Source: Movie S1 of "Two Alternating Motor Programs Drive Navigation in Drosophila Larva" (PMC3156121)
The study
The authors film freely moving second-instar larvae with fluorescent muscles under a tracking microscope while temperature is varied over time, and measure how each body segment behaves during crawling and turning.

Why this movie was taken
It is part of the basic description of crawling. The larva (w;Mhc-GFP c110/CyO) carries GFP fused to muscle myosin heavy chain; GFP brightens locally when muscle contracts. Right panel: the larva on agar, kept centred by a motorised stage, with its outline, hand-marked segment boundaries (red lines), head (green marker), tail (red marker) and centreline points (blue). Left panel: kymograph of fractional change in GFP intensity relative to a reference image, lighter meaning brighter; time runs horizontally in seconds, body position vertically (head 0, left side positive, right side negative, tail at both ends). The red vertical line appears to mark current time; in the file's first frame it sits at the right end, so that frame may be out of sequence. Images were acquired at 8 Hz. No scale bar.

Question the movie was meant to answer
How does contraction of the body segments vary along the body, between sides and over time as the larva crawls?

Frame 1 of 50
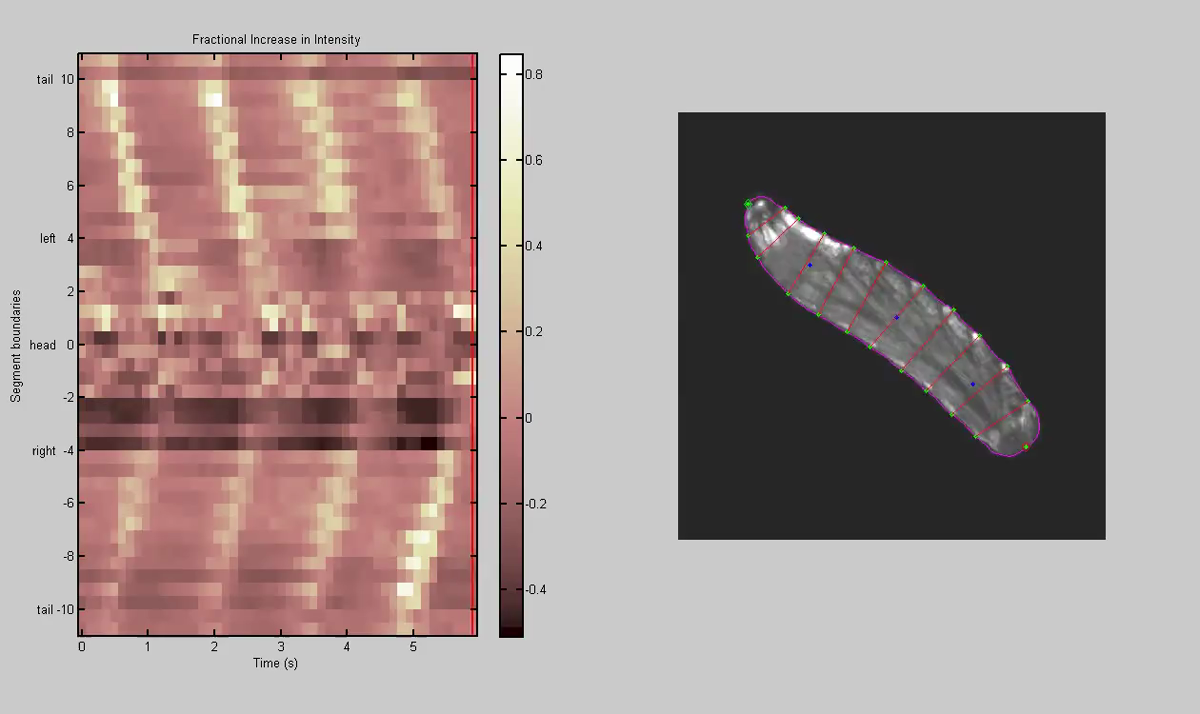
The larva crawls with a body wall of repeated segments, each carrying left and right sets of muscles that press on a fluid-filled cavity. In other work on larvae, segmental circuits in the ventral nerve cord fire motor neurons in sequence from tail to head. Each segment shortens and then re-extends as the wave passes, carrying the body forward. Here GFP on muscle myosin brightens as fibres shorten and pack together, so the recording tests how contraction travels along the body and whether the two sides match.

The kymograph already summarises about 6 s: four waves run from tail toward head, one roughly every 1.5 s, each crossing the abdomen in well under a second. Left and right fire nearly together, but unequally: the left signal is stronger in the first two waves, the right in the fourth.

With the time cursor at the end, the fourth wave has left the abdomen, whose segments look dim and extended, while muscles near the head and along one anterior flank are bright. That one-sided contraction may be the wave's end or a slight head bend. The persistent dark right anterior band probably reflects a bright reference image, not lasting relaxation. This frame may be out of sequence.

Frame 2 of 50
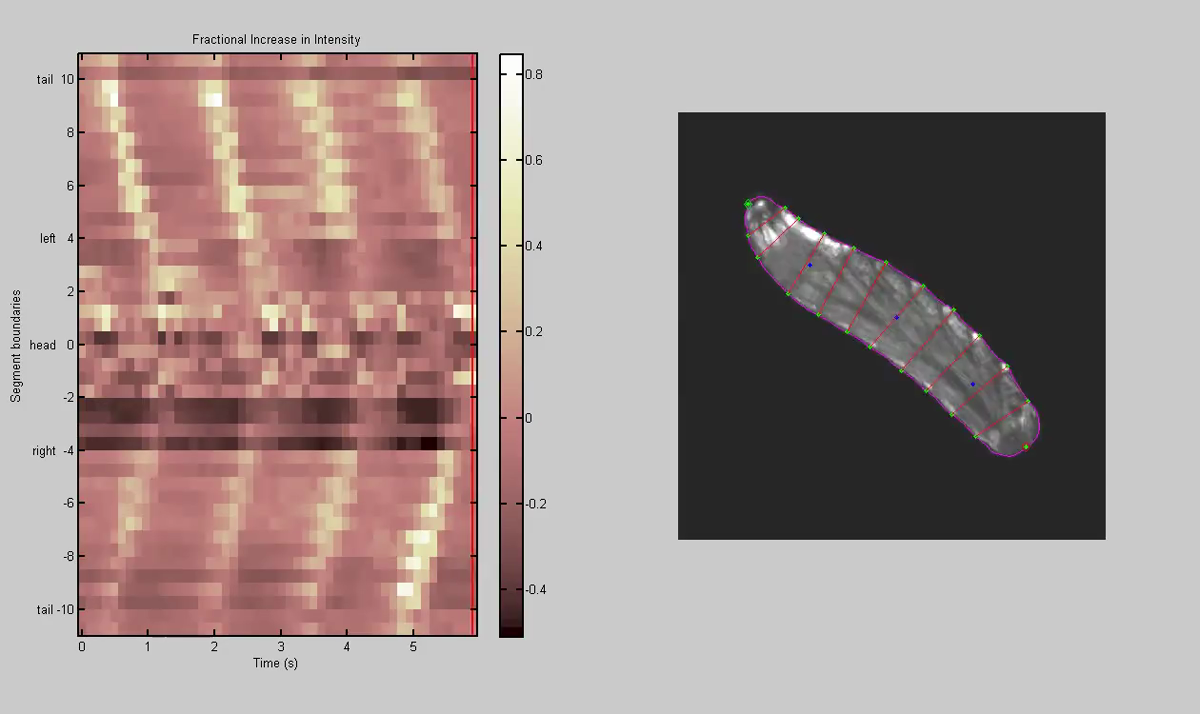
The larva does not change over this interval: its posture, its bright anterior flank and the time cursor near 6 s are the same as before. Because the clock has not advanced, this is a repeated image and says nothing about a pause in crawling or how long those anterior muscles stay contracted.

The recorded history does support the earlier reading of the dark right anterior band. Those segments brighten relative to their own low baseline at about 1.2, 2.5, 4.2 and 5.6 s, just as each wave leaves the right abdomen. Their muscles therefore probably do contract as each wave reaches them, with an unusually bright reference image holding their values below zero. The forward wave would then continue into the anterior segments on the right side, rather than stopping at the front of the abdomen.

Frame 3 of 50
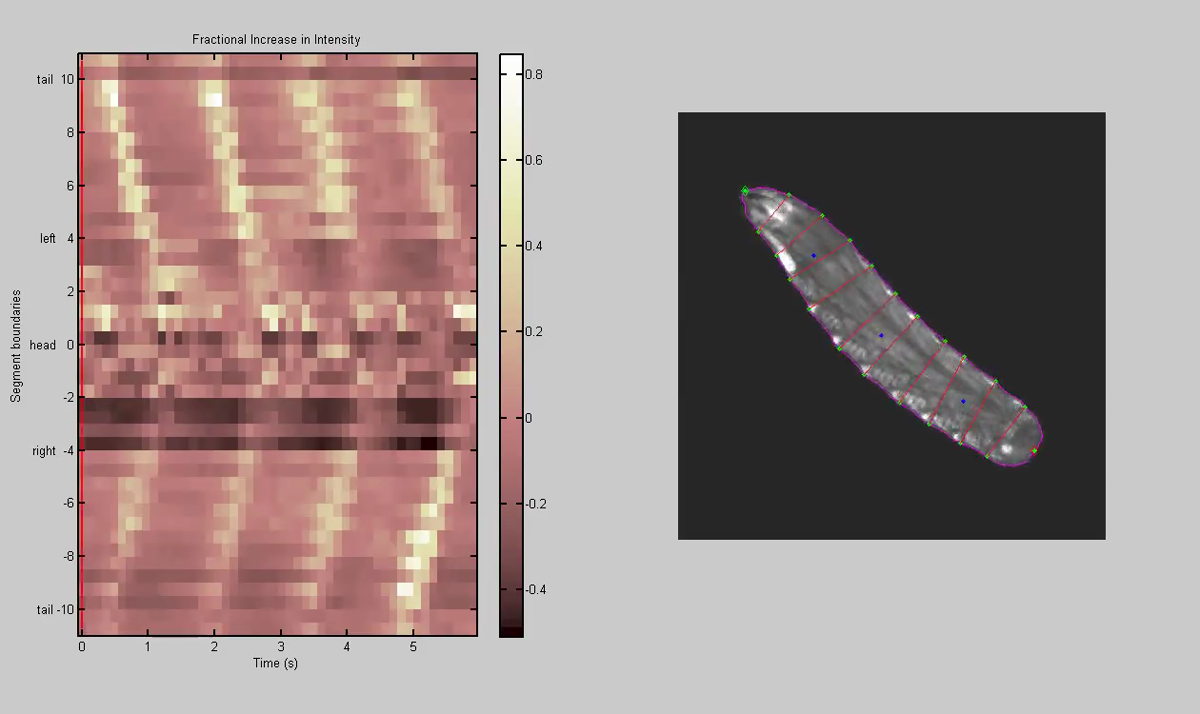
The larva is now at the true start of the recording, between waves: the time cursor sits at 0 s, about 0.3 to 0.4 s before the first contraction appears in the tail segments. Its abdomen is dim on both sides, and the body is slightly longer and slimmer with a tapered, extended head. Relaxed abdominal muscles probably leave the segments stretched, with fluid pressure holding out the front end. The jump from the previous image is therefore a reset, not a movement from that posture.

A short, intense patch now lies on the left flank just behind the head, where the kymograph is also slightly bright at 0 s, while the right flank is dim. This may be the end of an earlier wave or local head steering, but body roll could also bring a brighter muscle to the edge. The right anterior flank looked bright at 6 s yet scored near or below zero there, which strengthens the idea that its reference image was unusually bright.

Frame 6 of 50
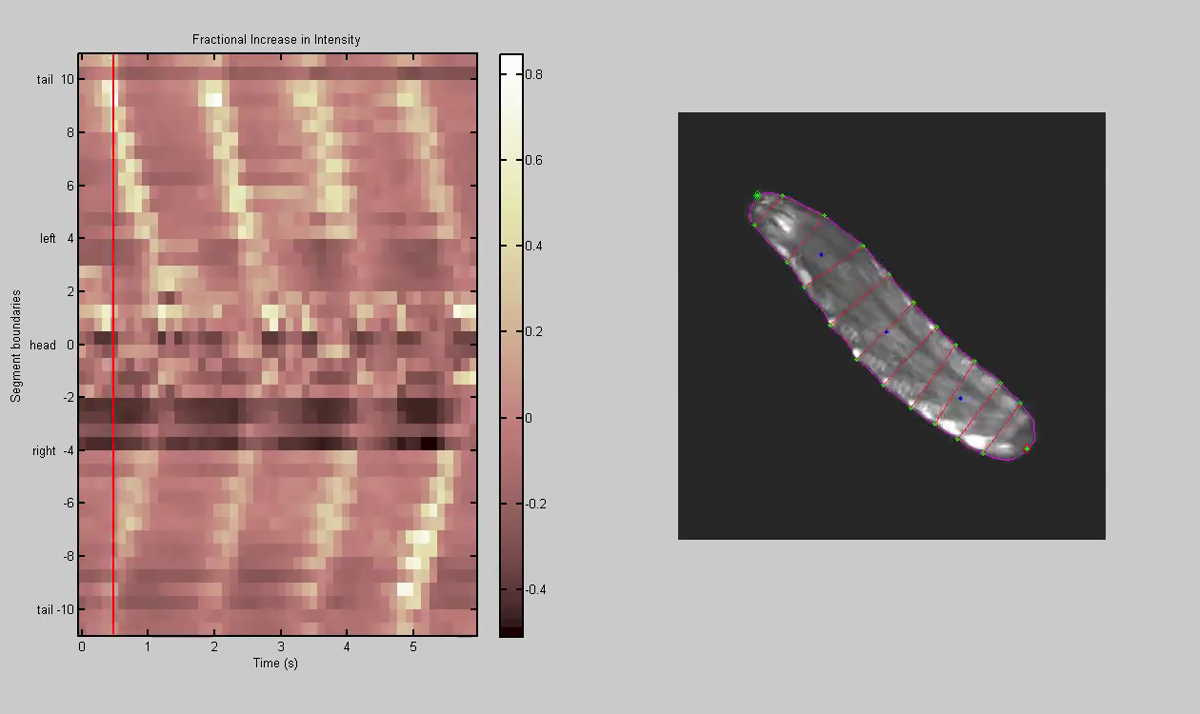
The larva is starting a new forward stride, with contraction recruited first in its rearmost abdominal segments and now spreading forward. By 0.5 s, muscles along the left flank near the tail have brightened strongly, then those one segment ahead, and the boundaries there have drawn closer together. The right flank brightens far less, yet its posterior segments also shorten, so both sides probably contract. The body probably lies rolled, because the dark line between its muscle sets, likely the midline, runs well to the right of centre; the two flanks then show different muscles, which may explain part of the weak right signal. The middle abdomen is still dim.

At the front, the intense left patch fades and spreads as the segments just behind the head lengthen. This favours the earlier idea that it was the end of a previous wave. Meanwhile the foremost segment shortens by about a third and the whole body shortens by about 5%. Work on larval crawling describes a piston phase in which head and tail advance together and body length stays nearly constant (PMC9199175). A shrinking body does not fit that alone: the tail is probably advancing before the front extends, while local head muscles draw the tip in.

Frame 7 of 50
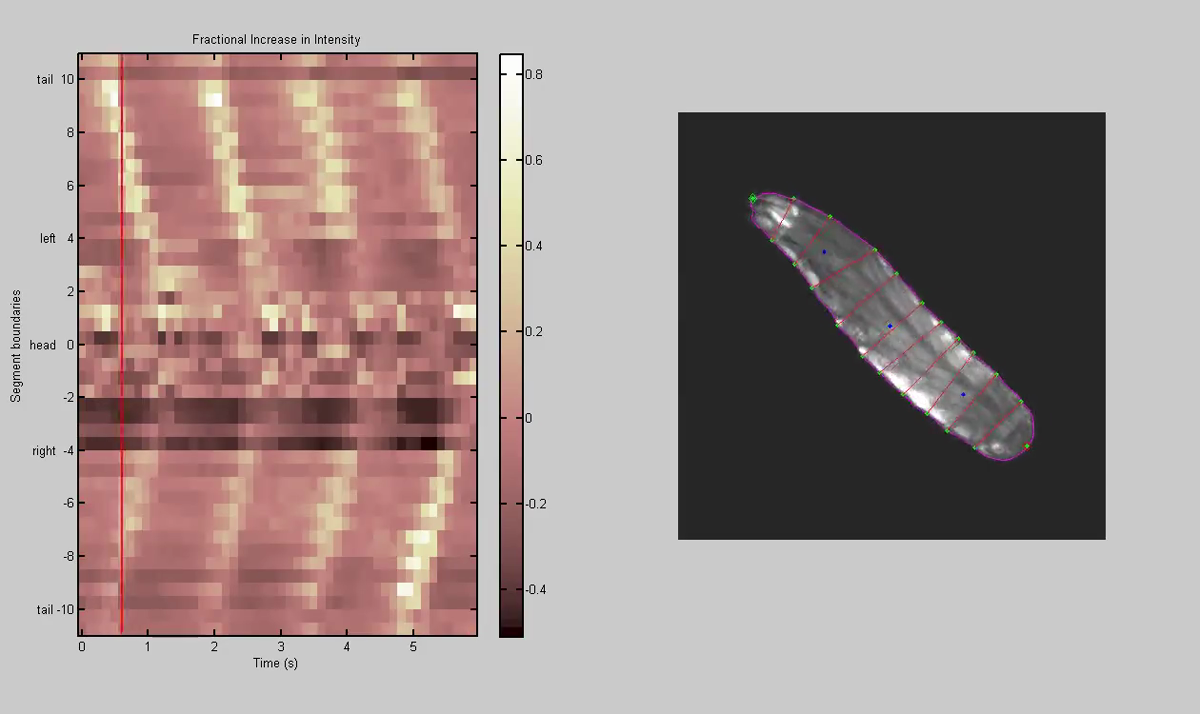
The forward wave is now moving through the middle of the abdomen, and the muscles behind it are relaxing. Between about 0.5 and 0.6 s the most intense contraction on the left flank advances by roughly one and a half to two segments. The segments it enters shorten, while the rearmost abdominal segment dims and starts to lengthen. Two or three neighbouring segments are bright together, so each probably begins contracting before the one behind has fully relaxed. In a network model of larval crawling, excitation of the next segment together with inhibition sets this sequence (PMC3616270).

The right flank now brightens at the same body level as the left, more weakly, and its boundaries crowd there too. This supports the earlier view that both sides contract in step, with the weaker signal not necessarily meaning weaker force. Head-to-tail length barely changes, as extension elsewhere offsets the shortening.

Part of that extension is at the front. The foremost segment, shortened at stride onset, lengthens by about half on both sides, and the bright muscles inside the head move closer to its tip. The head skeleton is probably being thrust forward while the wave is still far behind, pushed by body fluid or by its own muscles. The region just behind the head is still dim.

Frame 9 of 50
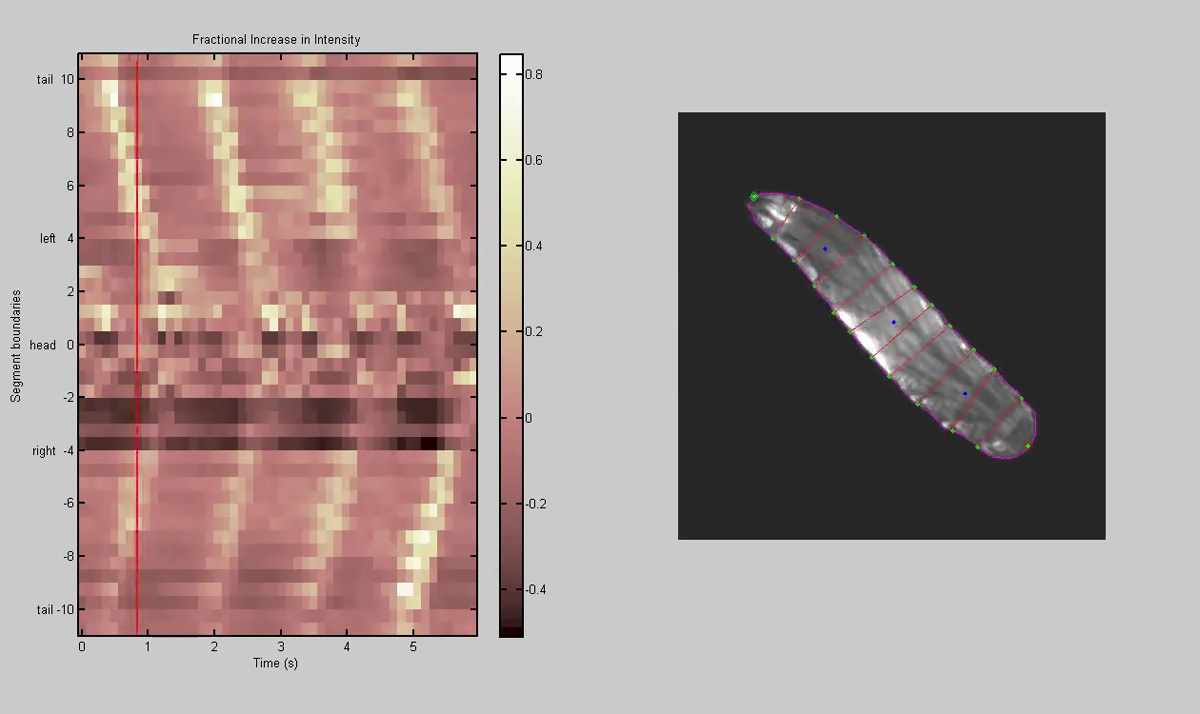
The contraction wave has reached the anterior half of the abdomen while the segments it crossed recover. Between about 0.6 and 0.85 s, the brightest left-flank muscles shift forward by roughly two segments, and the boundaries around them close up. Behind them, the posterior segments dim and lengthen on both sides. At this pace, about eight to ten segments per second, each segment contracts only briefly, with neighbours still overlapping.

Head-to-tail length stays nearly constant, so lengthening behind again balances shortening ahead. Relaxed segments are probably re-extended by body fluid, cuticle elasticity and pull from contracting neighbours, though this recording cannot separate those forces.

The right flank again brightens less, but its boundaries crowd and spread at similar levels, supporting paired contraction. The tail starts no second wave, so this stride still carries a single wave. Bright muscles inside the head, perhaps including mouthpart muscles, now lie close to the head tip, as if the head skeleton is held forward. They have been bright in every image so far, so their brightness alone does not show contraction. The segments just behind the head remain dim.

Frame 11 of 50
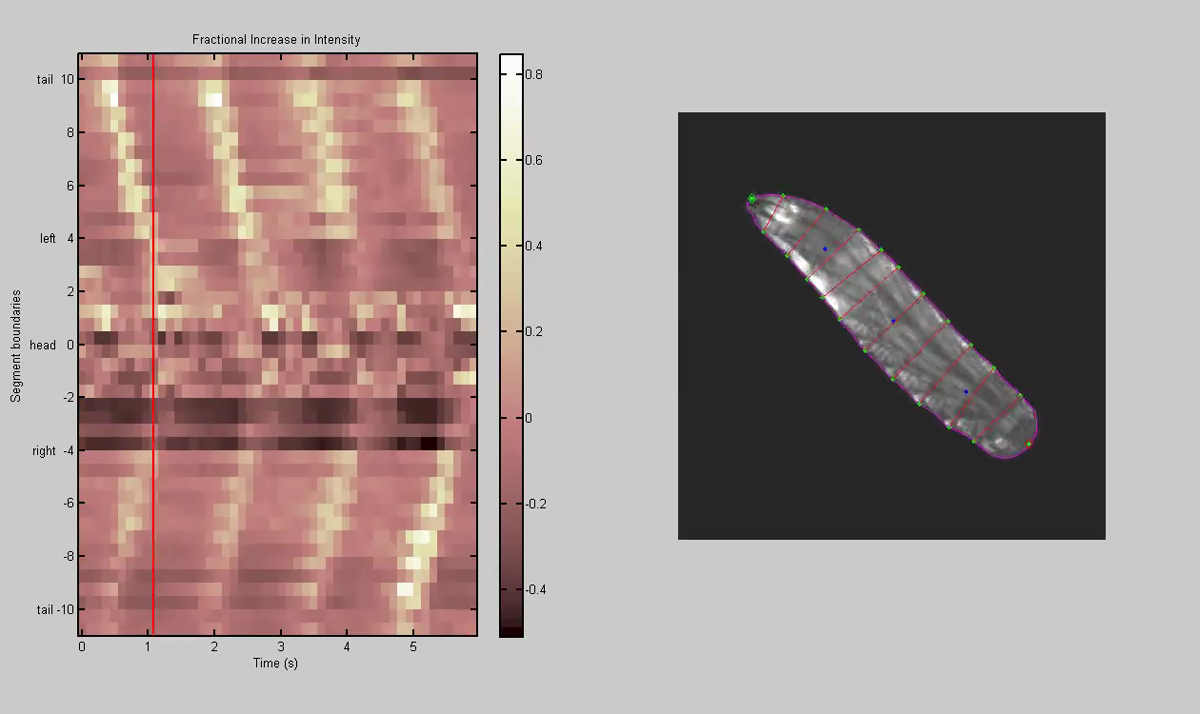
The contraction wave is leaving the abdomen and entering the segments just behind it, probably the thorax. Between about 0.85 and 1.1 s, the brightest left-flank muscles move forward by about two segments, so the wave keeps its earlier pace. Boundaries close up at the new site on both flanks, though the right again brightens little; this further supports paired contraction despite unequal GFP signals.

Segments that were contracted in mid-body have dimmed and visibly re-lengthened within 0.25 s, yet head-to-tail length is nearly unchanged. The larva is thus still trading shortening ahead for extension behind. The whole rear abdomen is now relaxed, with no new contraction at the tail.

The foremost segment shortens as its rear boundary approaches the head tip, and the bright muscles inside it begin to draw back from the tip. The segment behind it stretches slightly. The head may be folding inward, or local muscles may be preparing the next mouth-hook movement. Those internal muscles stay bright whether the head is extended or short, so only their displacement is informative here.

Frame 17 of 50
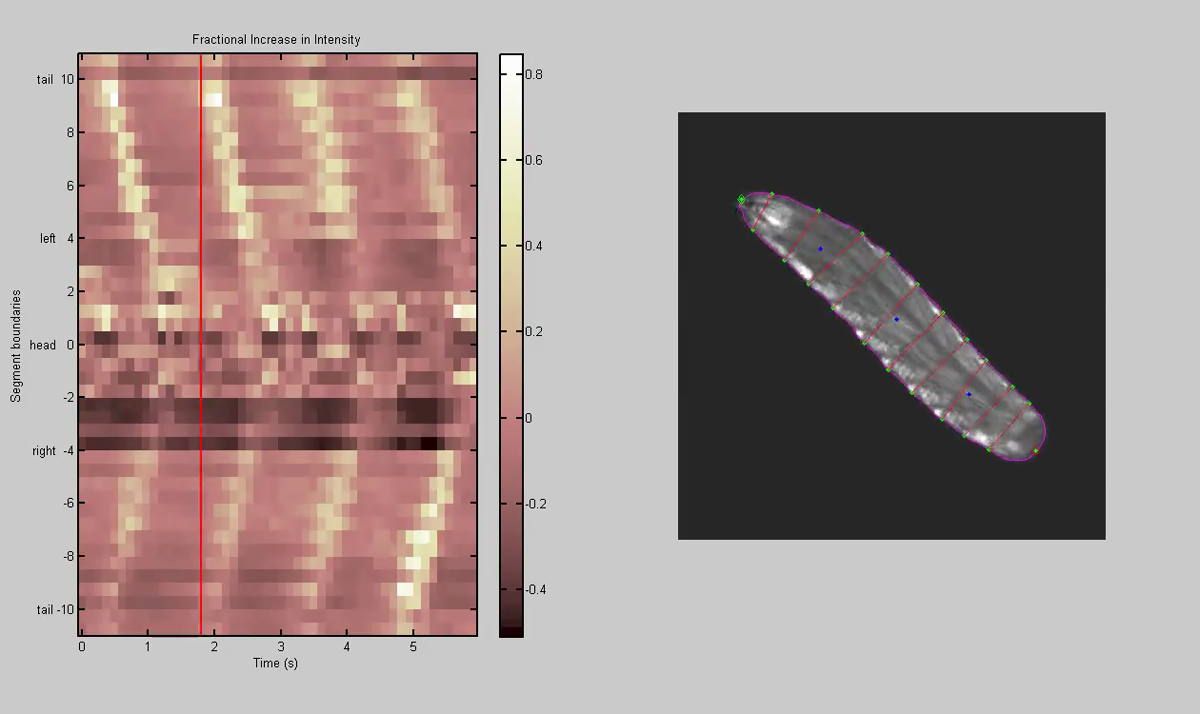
The larva completes its first contraction wave in the thorax, keeps the abdomen relaxed for several tenths of a second, and is now starting the next stride. By about 1.4 s the bright left-flank contraction has advanced only to the segments close behind the head. There it lingers and shrinks rather than advancing at its abdominal pace, perhaps because thoracic muscles relax more slowly.

The foremost segment is shortest at about 1.2 to 1.3 s, then lengthens, and the head tapers outward by 1.8 s. Recently contracted anterior segments also re-extend. Head-to-tail length grows by about 5%, so extension now exceeds shortening, unlike mid-wave.

At 1.8 s left-flank muscles at the tail already brighten, to about 0.3 to 0.4 above reference, and the rearmost segments there are shorter than at 1.6 s. Posterior recruitment has therefore begun about 1.5 s after the previous onset, while a patch of left muscle behind the head is still bright. The tail thus restarts after the wave has left the abdomen but before the anterior muscles have fully relaxed.

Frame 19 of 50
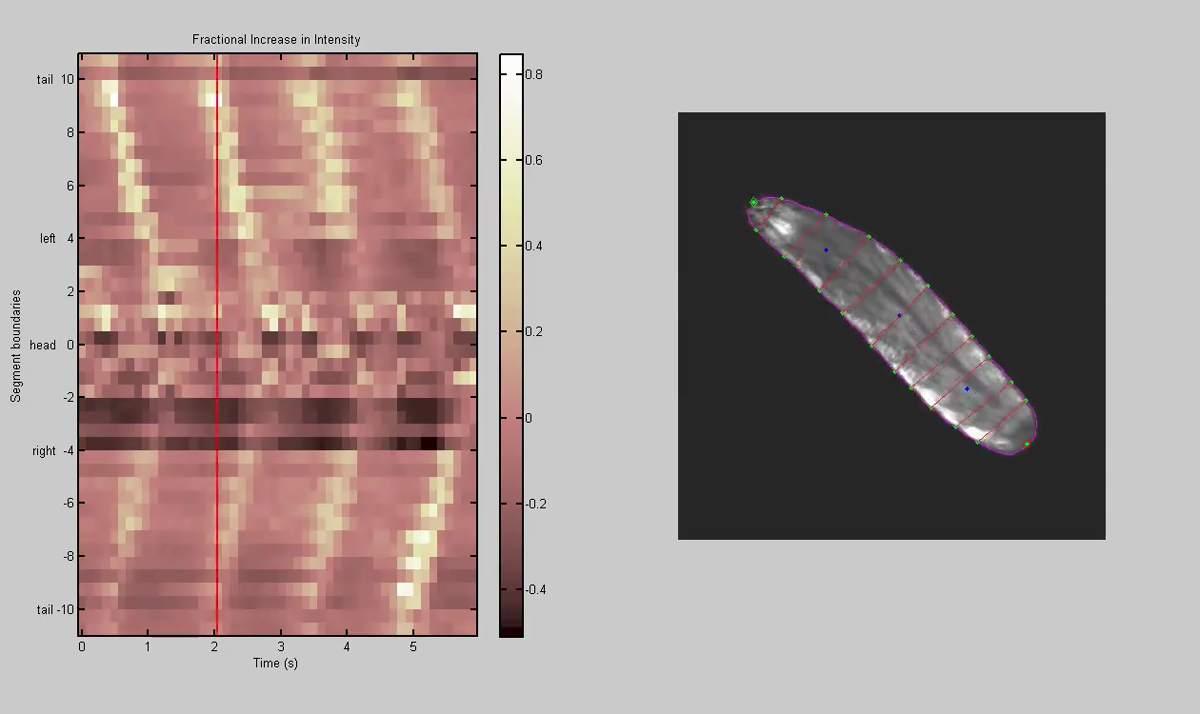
The larva has now launched its second forward wave, repeating the first stride's tail-first recruitment. By about 1.9 s the left-flank muscles of the rearmost abdominal segments brighten sharply. By 2.05 s contraction also includes the two or three segments ahead, whose boundaries draw together, while the last segments remain bright. The right flank brightens more weakly at the same levels and its boundaries crowd too, again favouring paired contraction.

Head-to-tail length falls by nearly 6%, much as at the first stride's onset, and the head becomes blunter. The front half is still relaxed, so little re-extension offsets the rear shortening. The centring stage hides how much of this is tail advance or head withdrawal.

The bright left muscles behind the head fade only now, which again places the tail's restart within the anterior muscles' slow relaxation.

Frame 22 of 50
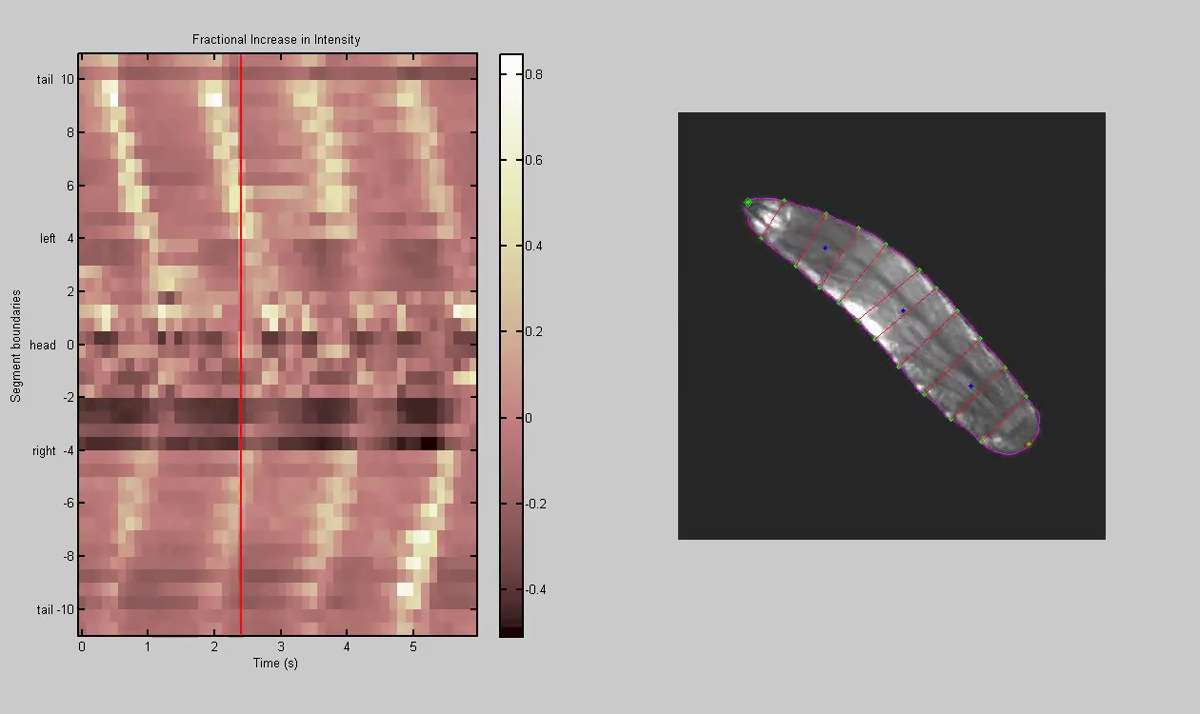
The second wave now sweeps through the middle of the abdomen, and the muscles that started it relax behind it. Between about 2.05 and 2.4 s, the strongest left-flank contraction advances by roughly four segments, from near the tail to the anterior half of the abdomen. That is about ten segments per second, close to the first wave's pace, so delays between neighbouring segments appear reproducible from stride to stride. Two to four neighbours remain bright together, again pointing to overlapping recruitment.

The rear segments dim and re-lengthen within about 0.25 s, without contracting again. Head-to-tail length changes by only 1–2%, as rear extension now roughly offsets shortening ahead. Mid-body boundaries crowd on the right flank as well, where GFP brightens briefly and less strongly, supporting paired contraction.

The head tip tapers outward while the wave is still behind it. Fluid displaced by abdominal shortening may push it out, although local head muscles could also do so.

